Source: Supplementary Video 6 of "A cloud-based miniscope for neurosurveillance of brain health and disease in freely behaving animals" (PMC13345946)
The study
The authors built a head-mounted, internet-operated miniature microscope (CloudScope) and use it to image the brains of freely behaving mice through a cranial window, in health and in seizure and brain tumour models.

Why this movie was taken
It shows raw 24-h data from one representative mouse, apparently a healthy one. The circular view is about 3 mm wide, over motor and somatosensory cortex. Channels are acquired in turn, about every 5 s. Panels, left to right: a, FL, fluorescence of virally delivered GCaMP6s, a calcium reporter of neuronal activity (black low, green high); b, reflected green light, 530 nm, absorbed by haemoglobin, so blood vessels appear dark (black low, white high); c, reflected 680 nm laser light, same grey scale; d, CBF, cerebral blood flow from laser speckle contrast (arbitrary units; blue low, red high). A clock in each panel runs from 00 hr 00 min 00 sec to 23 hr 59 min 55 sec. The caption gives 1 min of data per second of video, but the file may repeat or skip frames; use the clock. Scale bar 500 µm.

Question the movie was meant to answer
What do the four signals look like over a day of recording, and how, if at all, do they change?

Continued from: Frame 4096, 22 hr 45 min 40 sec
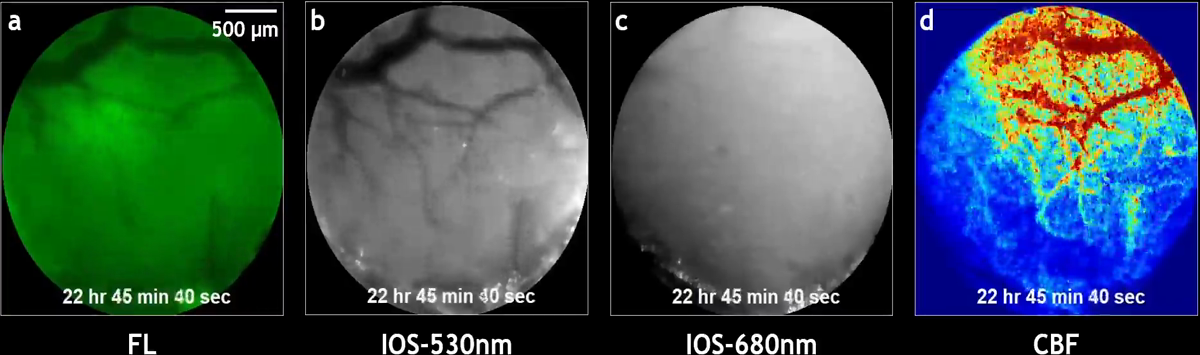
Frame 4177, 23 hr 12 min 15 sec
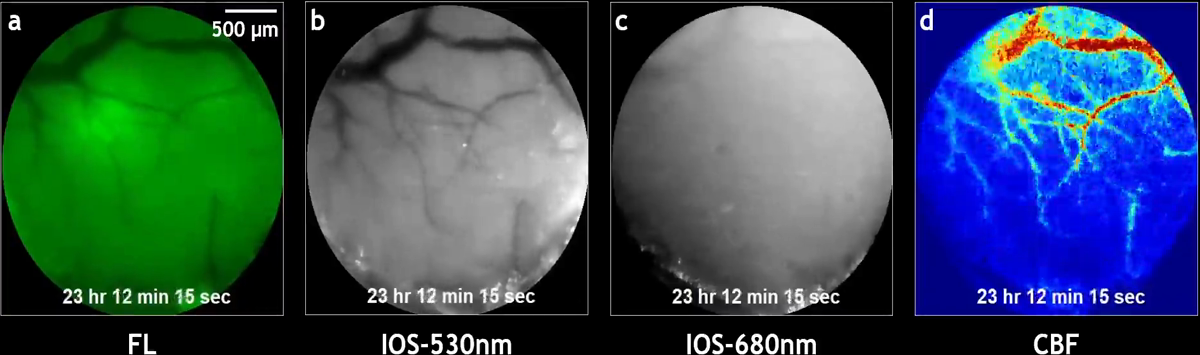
The cortex leaves its high-flow bout at once and settles into a low state, interrupted by a smaller rise. By 22 h 48 min, the next view, the flow index has about halved in the tissue and dropped in the loop and branches, while the trunk stays high. It drifts lower to 23 h 4 min, rises in the loop, descending branches and tissue near 23 h 7 to 23 h 9 min, and is low again by 23 h 12 min. Arteriolar tone or systemic drive can reverse this fast. The study's behaviour track scores the mouse as minimally mobile throughout, so the large bout was probably not a product of movement.

The 530 nm tissue lightens as the bout ends and the loop's right arm thins and fades, consistent with less haemoglobin and returning arteriolar tone. The left arm stays comparatively broad.

GCaMP6s regains about 11% in the patch as the bout ends, matching the loss of haemoglobin absorption, so no change in firing is needed to explain it. During the smaller rise the patch stays level, so here flow and calcium signal neither rise nor fall together. The 680 nm signal stays nearly steady.

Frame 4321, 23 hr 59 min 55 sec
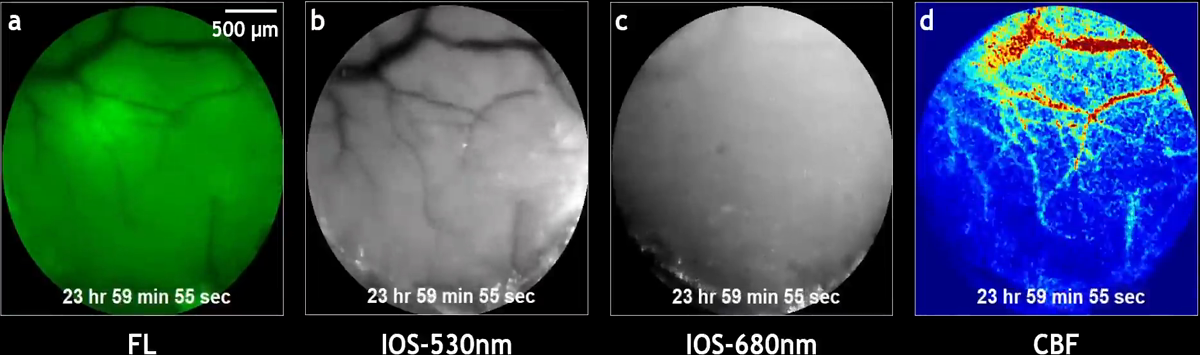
The cortex ends the day still making abrupt blood-volume bouts from a quiet low-flow state. Near 23 h 26 min and again from about 23 h 55 to 23 h 58 min, the flow index rises by about 70 to 80% in tissue and strongly in the loop, junction and descending branches. Each time the 530 nm tissue darkens about 12 to 14% and the loop's arms become darker and broader, so more haemoglobin and dilated vessels accompany the flow. The first bout is gone at the next view; the second spans two views and collapses by the final frame, within less than three minutes. A smaller rise near 23 h 36 min comes between them.

The study's behaviour track scores the mouse as minimally mobile, apart from a short stir near the first bout. REM sleep, which in other mice brings the largest rises in blood volume (PMC7758068), is a good candidate but unproven. The final flow map is speckled over low tissue, so noise explains those points better than a new surge.

GCaMP6s dims about 6% in the patch in the first bout and about 10% around it in the second, then recovers, within what haemoglobin absorption could produce.

Over the whole day the vessel layout and the GCaMP6s patch persist, so no vessel is lost. Compared between quiet periods, however, the patch is about 7 to 8% dimmer late in the day than in the first hours, from slow bleaching, drift or lower activity.

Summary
Cortical neurons, glia and vessels work as a coupled system: in other work, neuronal activity and arousal alter arteriolar tone, and so flow and blood volume. Over 24 h this cortex moved between a quiet low-flow state and two kinds of high-flow event, without lasting vessel loss.

The first kind is an active spell lasting tens of minutes to hours (10 to 30 min, near 3 h, 5 h 30 min to 6 h 18 min, 9 h, 13 h to about 15 h 20 min, 17 h 45 min, 21 h 10 min to 22 h). Tissue flow index is on average about 60% above quiet, GCaMP6s is about 6% brighter, and 530 nm darkens only slightly. The study's behaviour track, in a companion video that matches this recording in time, scores intermediate movement or running in these spells. Aroused neurons and relaxing arterioles probably act together.

The second kind is a brief bout, present in one or two views 160 s apart (for example 1 h 36 min, 5 h 20 min, 8 h 40 min, 11 h 36 min, 22 h 46 min, 23 h 57 min). Flow rises as much, but 530 nm tissue darkens about 9 to 14%, pial vessels broaden and GCaMP6s usually dims. Most fall in periods scored as minimally mobile. REM sleep is the best candidate, since in other mice it dilates arterioles and raises blood volume far above waking levels (PMC7758068), but no sleep staging is shown.

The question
The movie answers this well for what the signals look like and partly for why they change. The flow index varies most and fastest; GCaMP6s varies by about 10 to 15% in a fixed patch; 530 nm is steady except for sharp darkenings in brief bouts; 680 nm drifts slowly by a few per cent. The frames at 16 h 0 min (quiet, low flow), 13 h 9 min (active, flow and GCaMP6s both high) and 22 h 46 min (bout, flow high, 530 nm dark, GCaMP6s dim) show the three states best. The first and last frames share one vessel layout. In matched quiet periods the patch is about 7 to 8% dimmer at the end of the day than in the first hours, a small slow loss. Flow values come from a colour scale that saturates in the largest vessels, movement may inflate active peaks, and one day in one mouse cannot establish a circadian rhythm.

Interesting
1. Brief blood-volume bouts occur in stillness and often reverse within three minutes. On average 680 nm does not darken across the tissue, and it brightens slightly over part of the large trunk, as if its blood were better oxygenated. I am confident the bouts are real and distinct from active spells, and moderately confident that many are REM sleep; EEG and EMG would decide.

2. The sign of the GCaMP6s change depends on the kind of event: up in active spells, down in most brief bouts. Away from the patch it falls about 8% in the bouts, while 530 nm falls about 10%, so haemoglobin absorption could account for the dimming without lower firing. Confidence is high for the pattern and moderate for the cause; haemoglobin-corrected GCaMP6s or a calcium-independent fluorophore would test it.

3. In quiet periods the flow index of the loop's right arm falls by about 30% over the day and the arm looks fainter at 530 nm, while the index in the tissue it borders stays nearly constant. This vessel may slowly constrict while other paths supply the tissue. Confidence is low for the cause, as focus or illumination could drift; repeated two-photon diameter and red-cell speed, with dye transit to tell artery from vein, would test it.

